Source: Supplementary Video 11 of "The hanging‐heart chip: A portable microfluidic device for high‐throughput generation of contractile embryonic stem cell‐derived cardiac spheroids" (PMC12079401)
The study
The authors grow mouse embryonic stem cells (D3 line) as spheroids in hanging droplets on a chip, under conditions meant to let them differentiate into heart muscle, and test how the spheroids respond to isoproterenol and doxorubicin.

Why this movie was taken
It is the 'before' recording of the 0 µM (no isoproterenol) control in the isoproterenol test; a separate movie shows the 'after' recording. According to the methods, spheroids for this test were seeded at 30,000 cells/mL and cultured for 12 days on the chip. The view is a single panel of transmitted light without any fluorescent marker, showing one spheroid in a droplet; the chip's through-holes are 2 mm wide. The methods give a camera rate of 25 frames per second, so 250 frames would be about 10 s if the file keeps that rate, which is not confirmed. No clock or scale bar is visible in the frames supplied.

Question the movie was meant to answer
Before any treatment, does this spheroid show movement of its own, and if so, where, how often and how regularly?

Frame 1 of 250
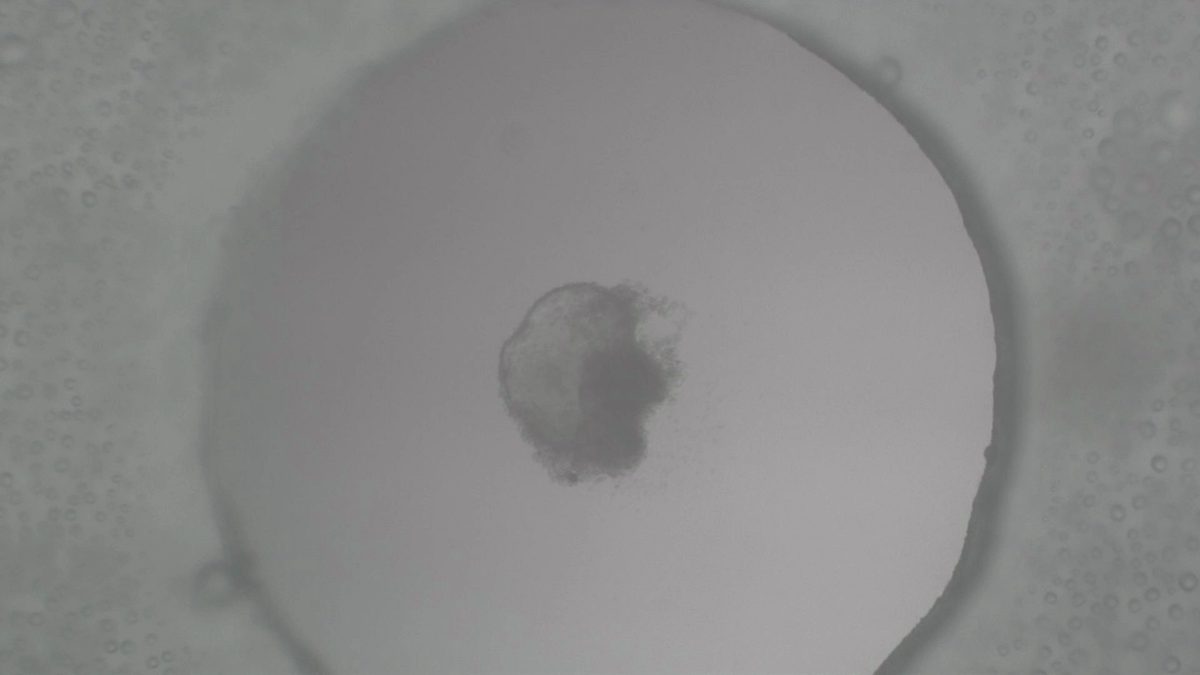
After 12 days in its hanging droplet, this mouse embryonic stem cell spheroid has become an uneven tissue. One side is a translucent, thin-rimmed dome, probably a fluid-filled cyst like those that form in older embryoid bodies when an epithelium pumps fluid inward. The other side is a dense, light-blocking cell mass with a ragged margin, and loose cells or debris lie scattered beside it, which suggests shedding or some cell death. If the surrounding rim is the 2 mm through-hole, the spheroid is roughly half a millimetre across, large enough that oxygen could run short in the dense part.

In other embryoid bodies, some cells become cardiomyocytes by this age. Pacemaker-like cells depolarise spontaneously, calcium enters and triggers further release from internal stores, sarcomeres shorten, and gap junctions spread the excitation so that a patch beats together. Isoproterenol would speed this through beta-adrenergic receptors and cAMP, but this control receives none, so the recording sets the intrinsic baseline for rate and regularity.

Without a marker, one still frame cannot show which cells are cardiac or whether they contract. The test is whether part of the tissue repeatedly shortens and relaxes, pulling on the passive cyst wall or ragged edge, rather than the whole spheroid drifting in the droplet.

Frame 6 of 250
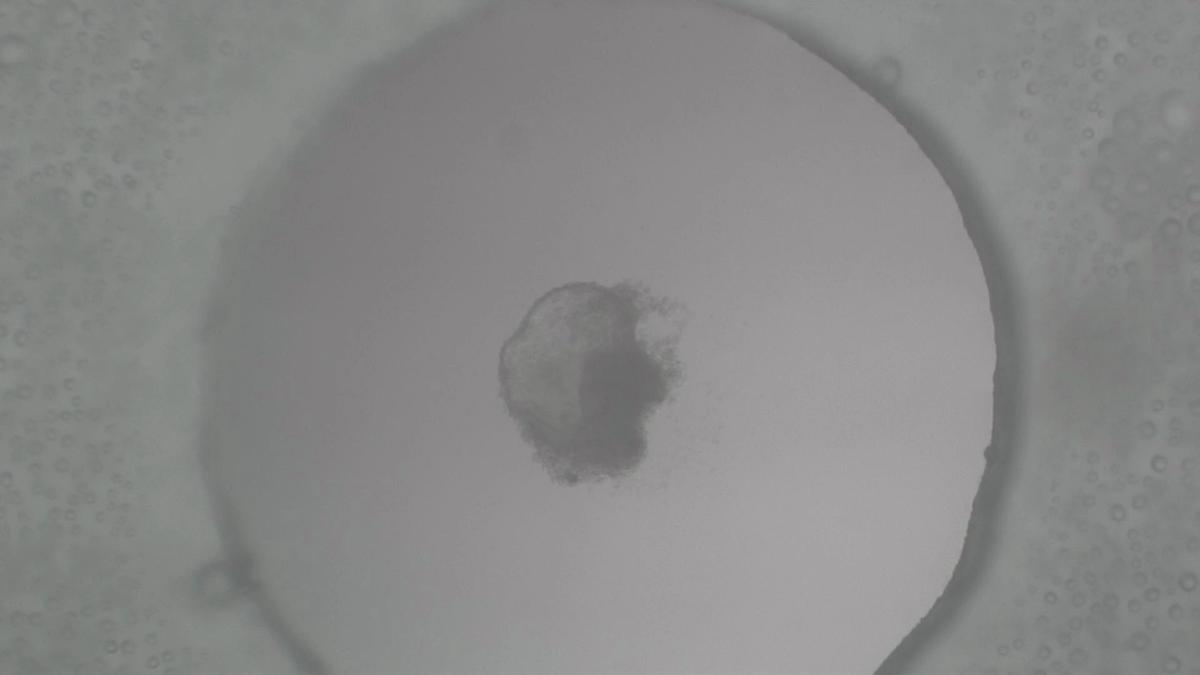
The spheroid is already beating: the movie opens on a contraction that peaks at frame 2 and has relaxed by about frame 6. At the peak, the shoulder where the cyst roof meets the dense mass is drawn roughly 2 µm toward that mass, if the well is 2 mm wide, and it then springs back. The outer margin on the far side of the dense mass has moved the opposite way by less than 1 µm and also returns. Tissue converging from both sides and then recoiling is an active shortening, because drift of the droplet would carry everything one way.

If the file runs at 25 frames per second, the release takes about 0.2 s, a speed that fits heart muscle and not the slow crawling or spreading of other cells. Cardiomyocytes are therefore probably present, and in such cells relaxation follows as calcium is pumped back into stores, the sarcomeres let go and the stretched neighbours recoil. No calcium is reported here, so that step is inferred. The movement is so small because the cardiac cells have to deform a large, mostly passive tissue.

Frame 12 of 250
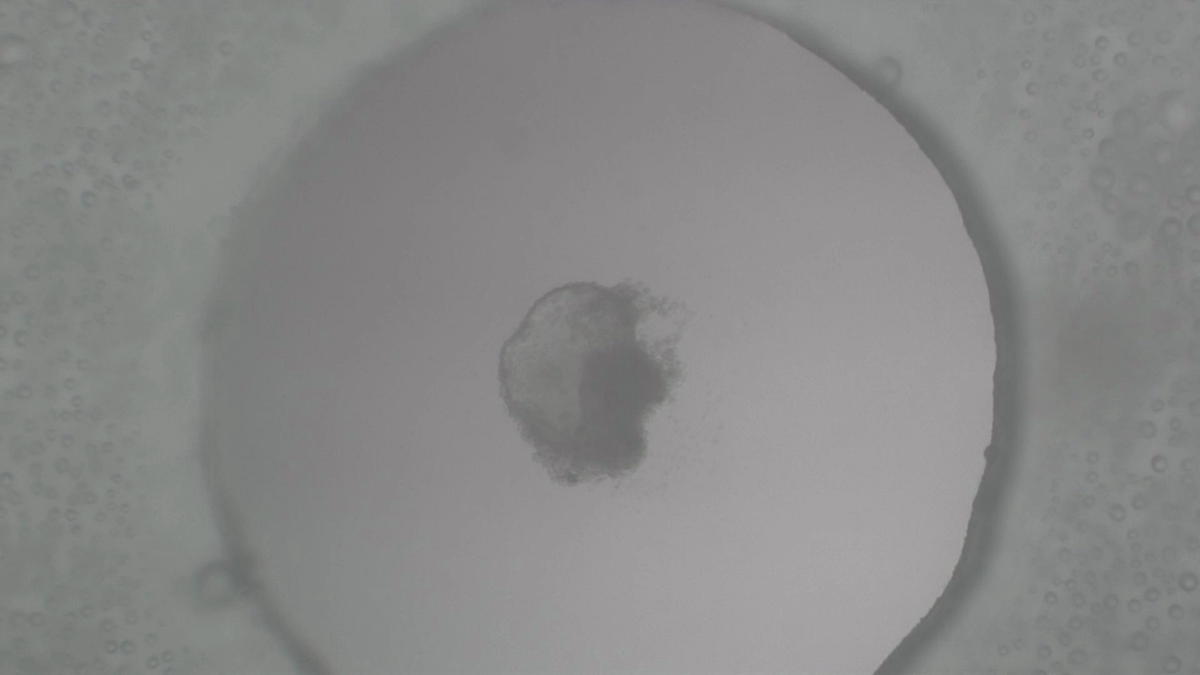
The cardiac tissue is now in its resting phase. From frame 6 to frame 12 the shoulder between cyst roof and dense mass stays at its relaxed position, and so does the opposite margin, so the contraction that ended around frame 6 is not followed at once by another. The tissue returns to the same length it held before, as expected if elastic recoil resets it after each shortening.

In other mouse embryonic stem cell cardiomyocytes this is when the pacemaker cells drift back toward threshold, partly through the funny current carried by HCN channels (PMC5744947), while their neighbours stay relaxed. That voltage change is invisible without a reporter. The pause also says that the rhythm is not a rapid flutter: with the first peak at frame 2, at least ten frames, about 0.4 s at 25 frames per second, pass without a second beat.

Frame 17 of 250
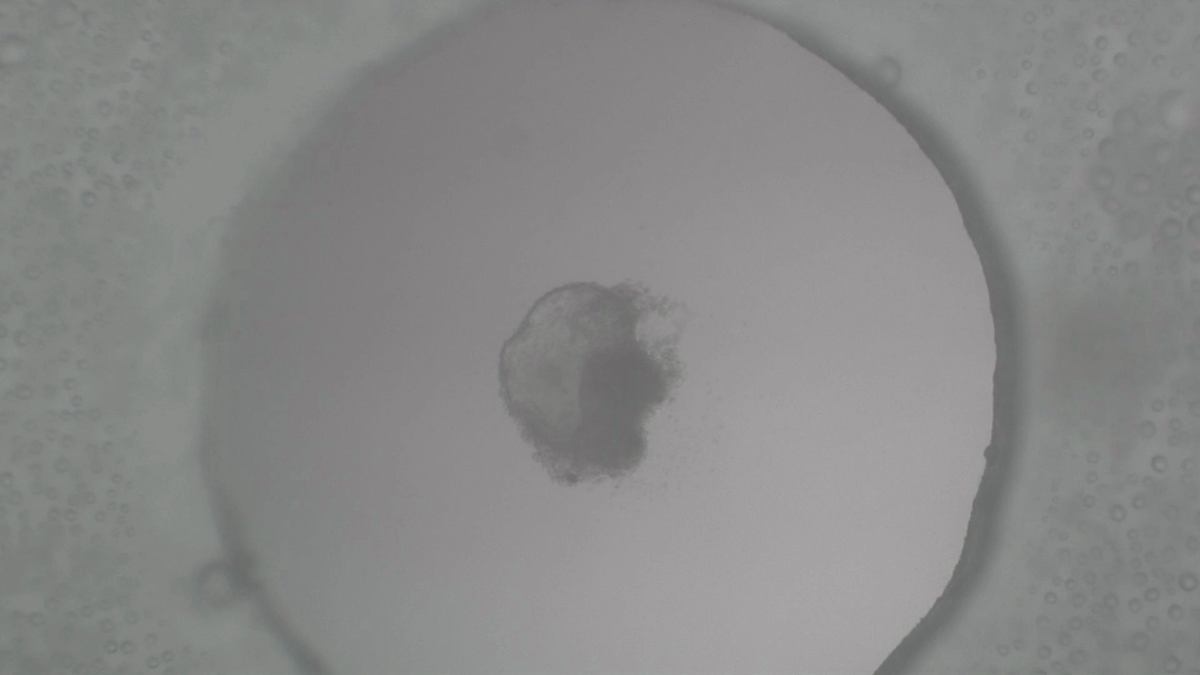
The spheroid stays in diastole from frame 12 to frame 17. The cyst roof, its shoulder next to the dense mass and the frayed strand all hold their relaxed positions, with no pull in either direction.

The pause since the peak at frame 2 now lasts fifteen frames, about 0.6 s if the file keeps 25 frames per second, so a steady rhythm faster than about 1.7 beats per second is excluded. The contraction and recoil took only a few frames, so the tissue spends most of its time relaxed. In heart muscle that long rest gives time to refill the calcium stores and lets the spontaneous depolarisation of pacemaker cells set the rate. Whether this was one twitch or part of a rhythm depends on when the next one comes.

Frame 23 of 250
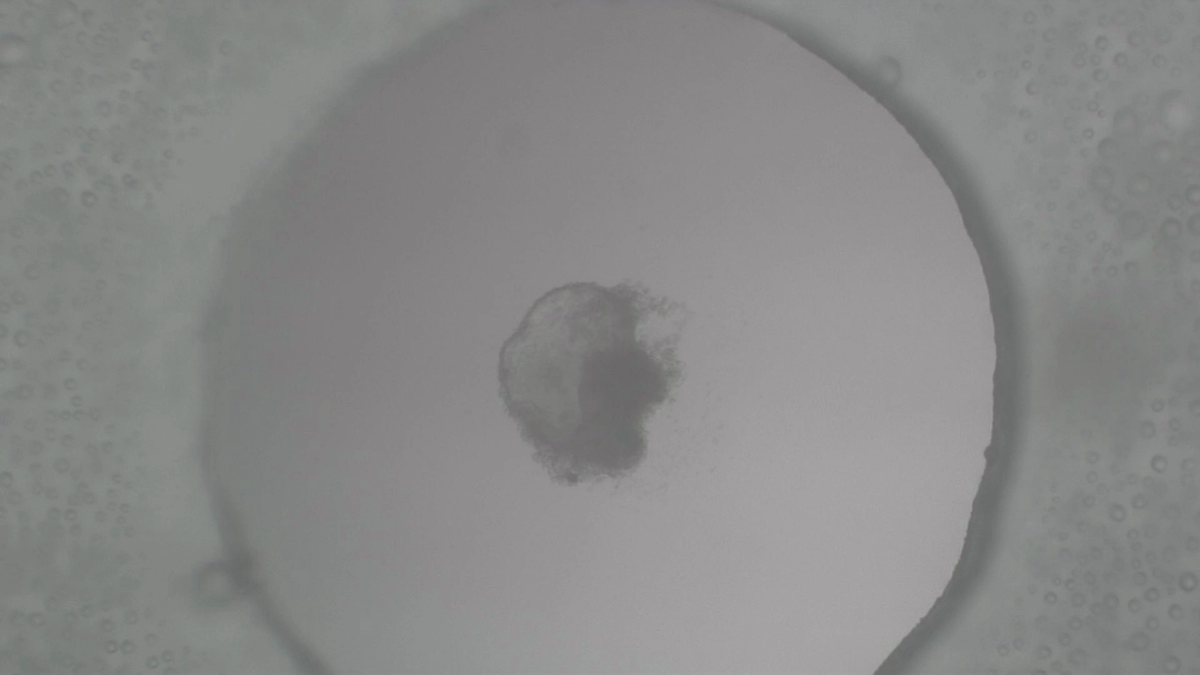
The cardiac tissue contracts again. It rests until frame 20, shortens abruptly within a frame or two to a peak at about frame 22, and is already letting go at frame 23. The motion repeats the first beat: the shoulder beside the cyst roof is drawn about 2 µm toward the dense mass, the opposite margin moves a little toward it from the other side, and the frayed cells are tugged along a frame later. The slight blurring of those loose cells is this tug.

The peaks at frames 2 and 22 are about 0.8 s apart at 25 frames per second, or 1.25 beats per second. The same site and direction both times point to one coupled patch, in which gap junctions would let an excitation recruit many cells almost together. Shortening is faster than the recoil, as in muscle where calcium is released in a burst and removed more slowly. Two beats give an interval but not yet a rhythm.

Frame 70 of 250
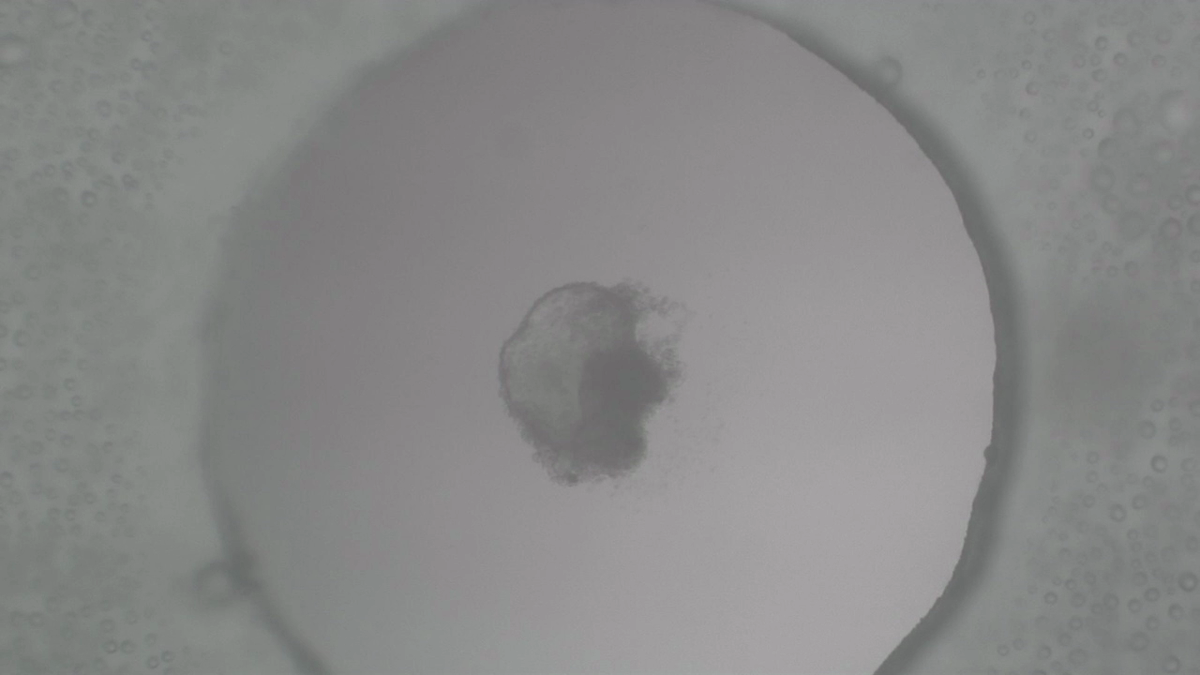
The patch has settled into a rhythm. After relaxing from the beat at frame 22 by about frame 25, it contracts again with peaks near frames 42 and 61, and at frame 70 it is back at rest. The intervals are 20 and 19 frames, about 0.8 s at 25 frames per second, so the rate holds at about 1.3 beats per second. Each beat draws the shoulder beside the cyst roof toward the dense mass by about the same 2 µm.

Even intervals and even strokes argue that one dominant pacemaker site leads and the rest of the patch follows each time. Competing pacemakers or blocked conduction would give dropped or grouped beats. In another study, wild-type mouse embryoid bodies beat about 50 times per minute on days 11 to 12 and 60 to 70 by days 15 to 16 at room temperature (PMC5744947), so this spheroid is on the quick side of a normal intrinsic rate. Temperature and rate of recording both affect that comparison.

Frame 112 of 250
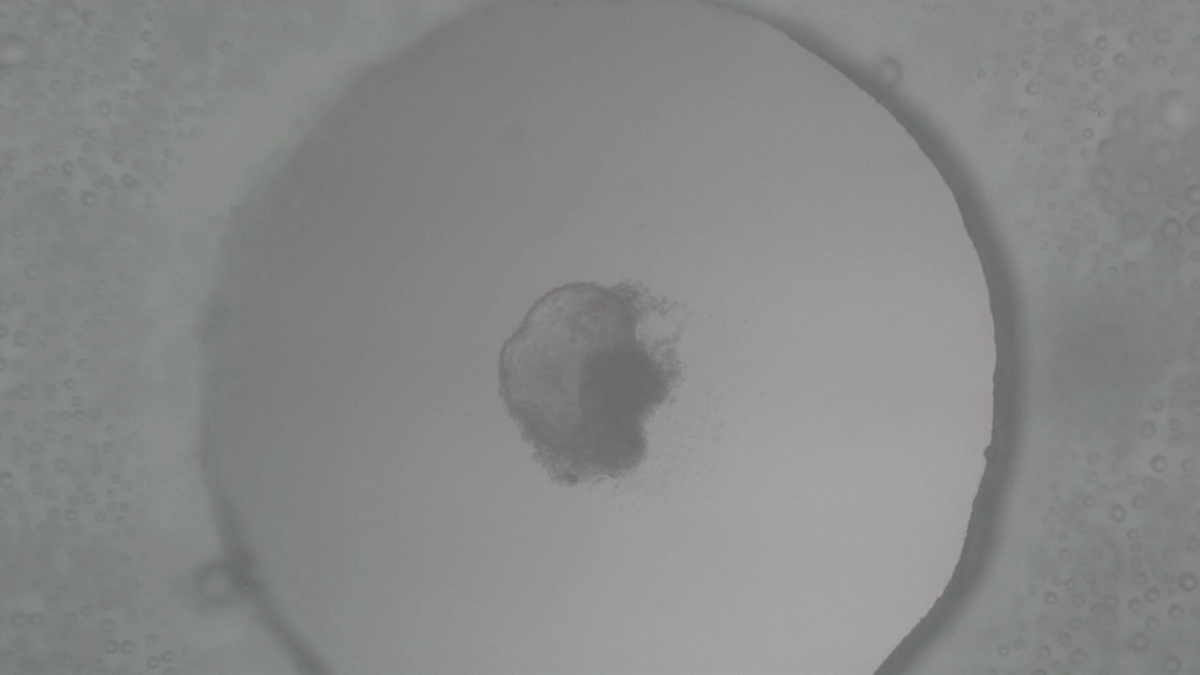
The spheroid keeps beating, with contractions at about frames 81 and 101 and a return to rest by frame 112. The spacing is again 20 frames, about 0.8 s at 25 frames per second, and neither a skipped nor an extra beat appears between frame 70 and frame 112.

The strokes also show how force travels through the tissue. The upper cyst and its shoulder swing farthest, the opposite margin of the dense mass moves inward about a third as far, and the far cyst wall shifts outward by only about half a micrometre. The thin wall may be bulging as the contraction squeezes the fluid behind it, or the whole cyst may simply be nudged sideways; the movie cannot separate these. Inward motion fades where the shoulder meets the upper border of the dense mass, so the shortening cells probably lie near that border, but the dense tissue blocks too much light to show them directly.

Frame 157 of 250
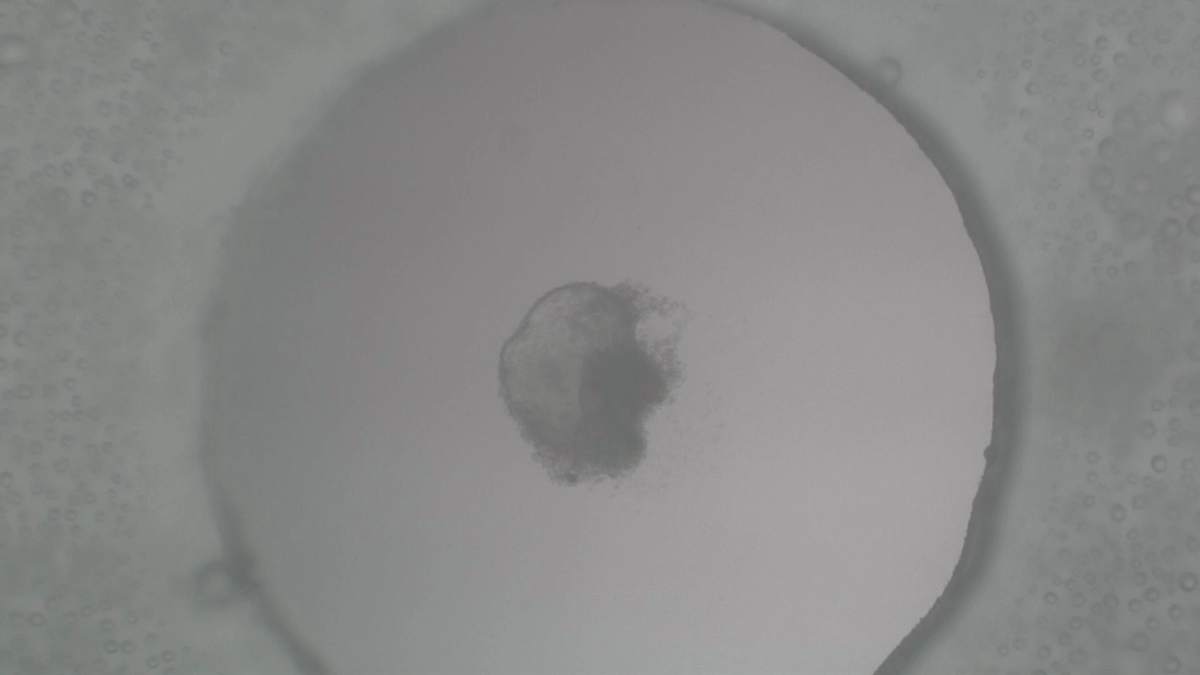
The rhythm goes on unchanged: the patch contracts with peaks near frames 120 and 140 and is relaxed again at frame 157. These peaks continue the intervals of 19 to 20 frames, close to 0.8 s at 25 frames per second, so the spheroid has held its rate of nearly 1.3 beats per second for most of the recording.

Each contraction lasts about 0.14 s at half its height and the tissue then rests for roughly half a second. A duty cycle like this leaves time for calcium stores to refill, which would help explain why the strokes stay about equally large and do not fade. The faint shading that pulses over the empty medium has a different period, about 22 frames, so it is a lighting effect and not the source of this beat. Bursts separated by pauses, which immature pacemaker tissue can show, are not seen here.

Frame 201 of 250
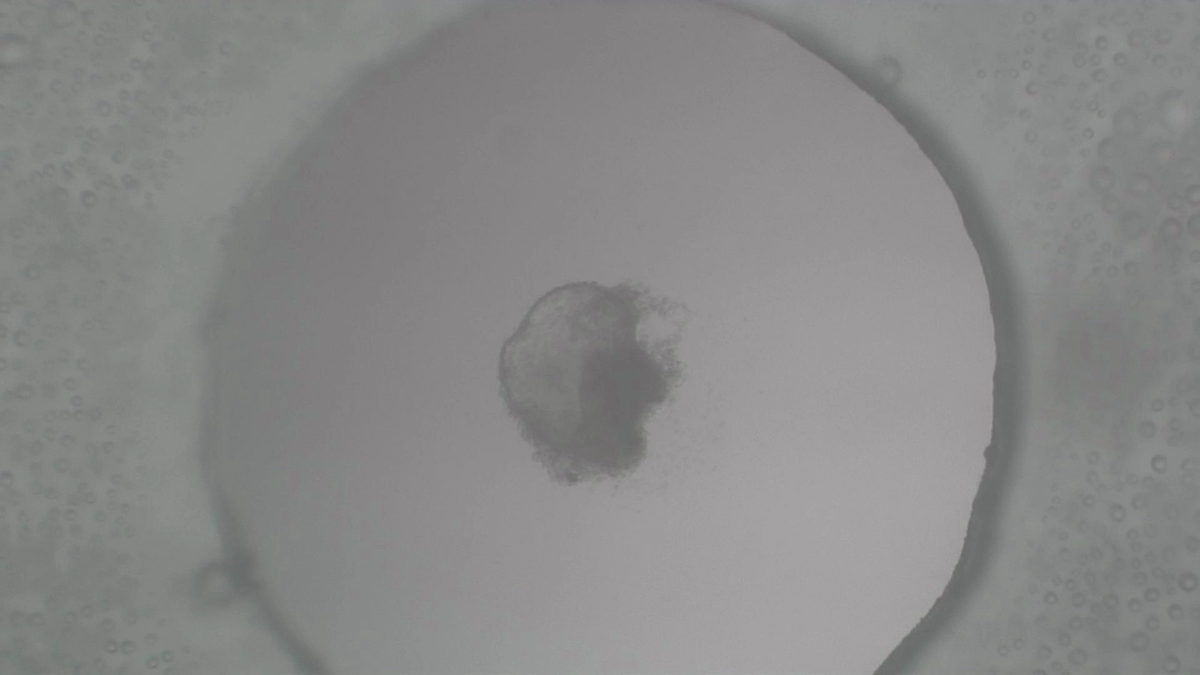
The patch beats three more times, near frames 160, 180 and 200, and is relaxing at frame 201. The interval stays at 20 frames, about 0.8 s at 25 frames per second.

A second kind of movement appears in this stretch. Between about frames 165 and 171 the whole spheroid and the loose cells beside it shift together by about a micrometre while the well edge stays still, and over the next twenty frames the spheroid settles into a slightly different position. Because everything goes one way and does not spring back, this is probably a sway of the droplet or a small flow in the medium, and not a contraction. The pacemaker takes no notice: the beat after the shift comes on time, with the same local shortening. The disturbance was therefore too weak to trigger or reset the rhythm, and the beat is generated by the tissue and not by motion of the fluid around it.

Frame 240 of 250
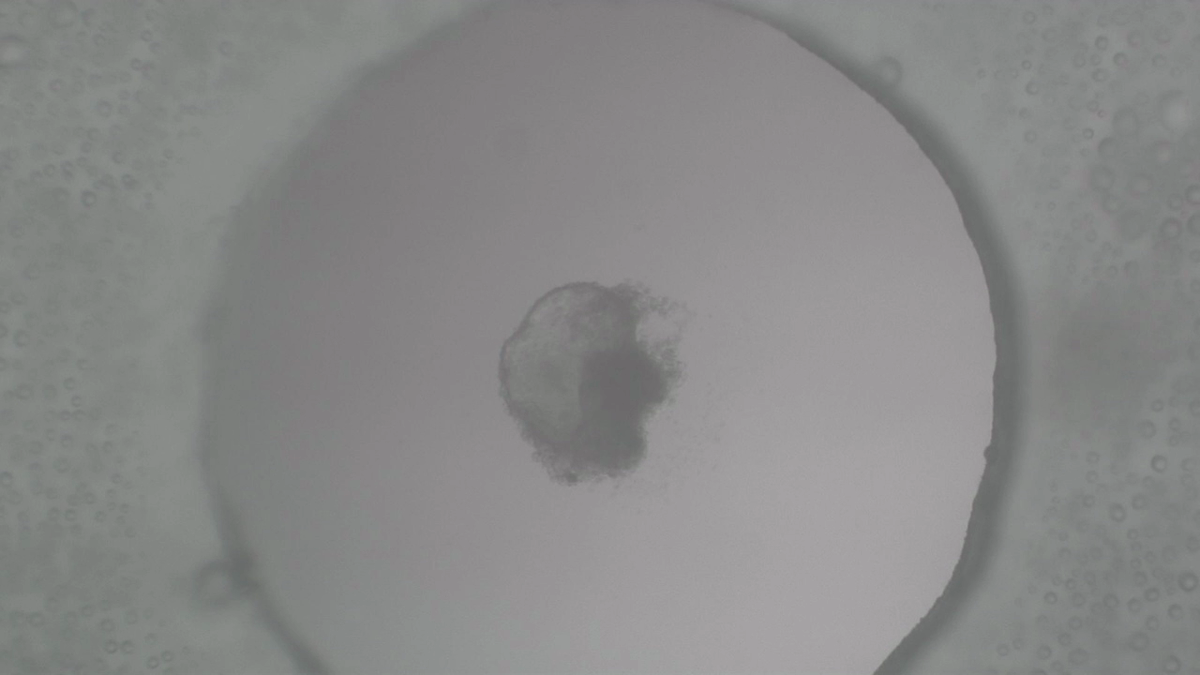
The cardiac patch contracts at about frames 219 and 239, and at frame 240 it is still recoiling from the second. The interval is 19 to 20 frames as before, so the rate remains about 1.3 beats per second at 25 frames per second, and the strokes still draw the shoulder beside the cyst roof toward the dense mass.

Since the first peak there have been twelve intervals, all of 19 or 20 frames, so the beat-to-beat variation is no larger than one frame, which is the limit of this recording. Such regularity is what a single dominant pacemaker coupled through the patch would give. The stroke is small because relatively few cardiac cells probably pull against a large passive mass and a fluid-filled cyst, and not because excitation fails. A baseline can now be given: about 76 beats per minute, with the largest movement where the cyst roof joins the dense mass.

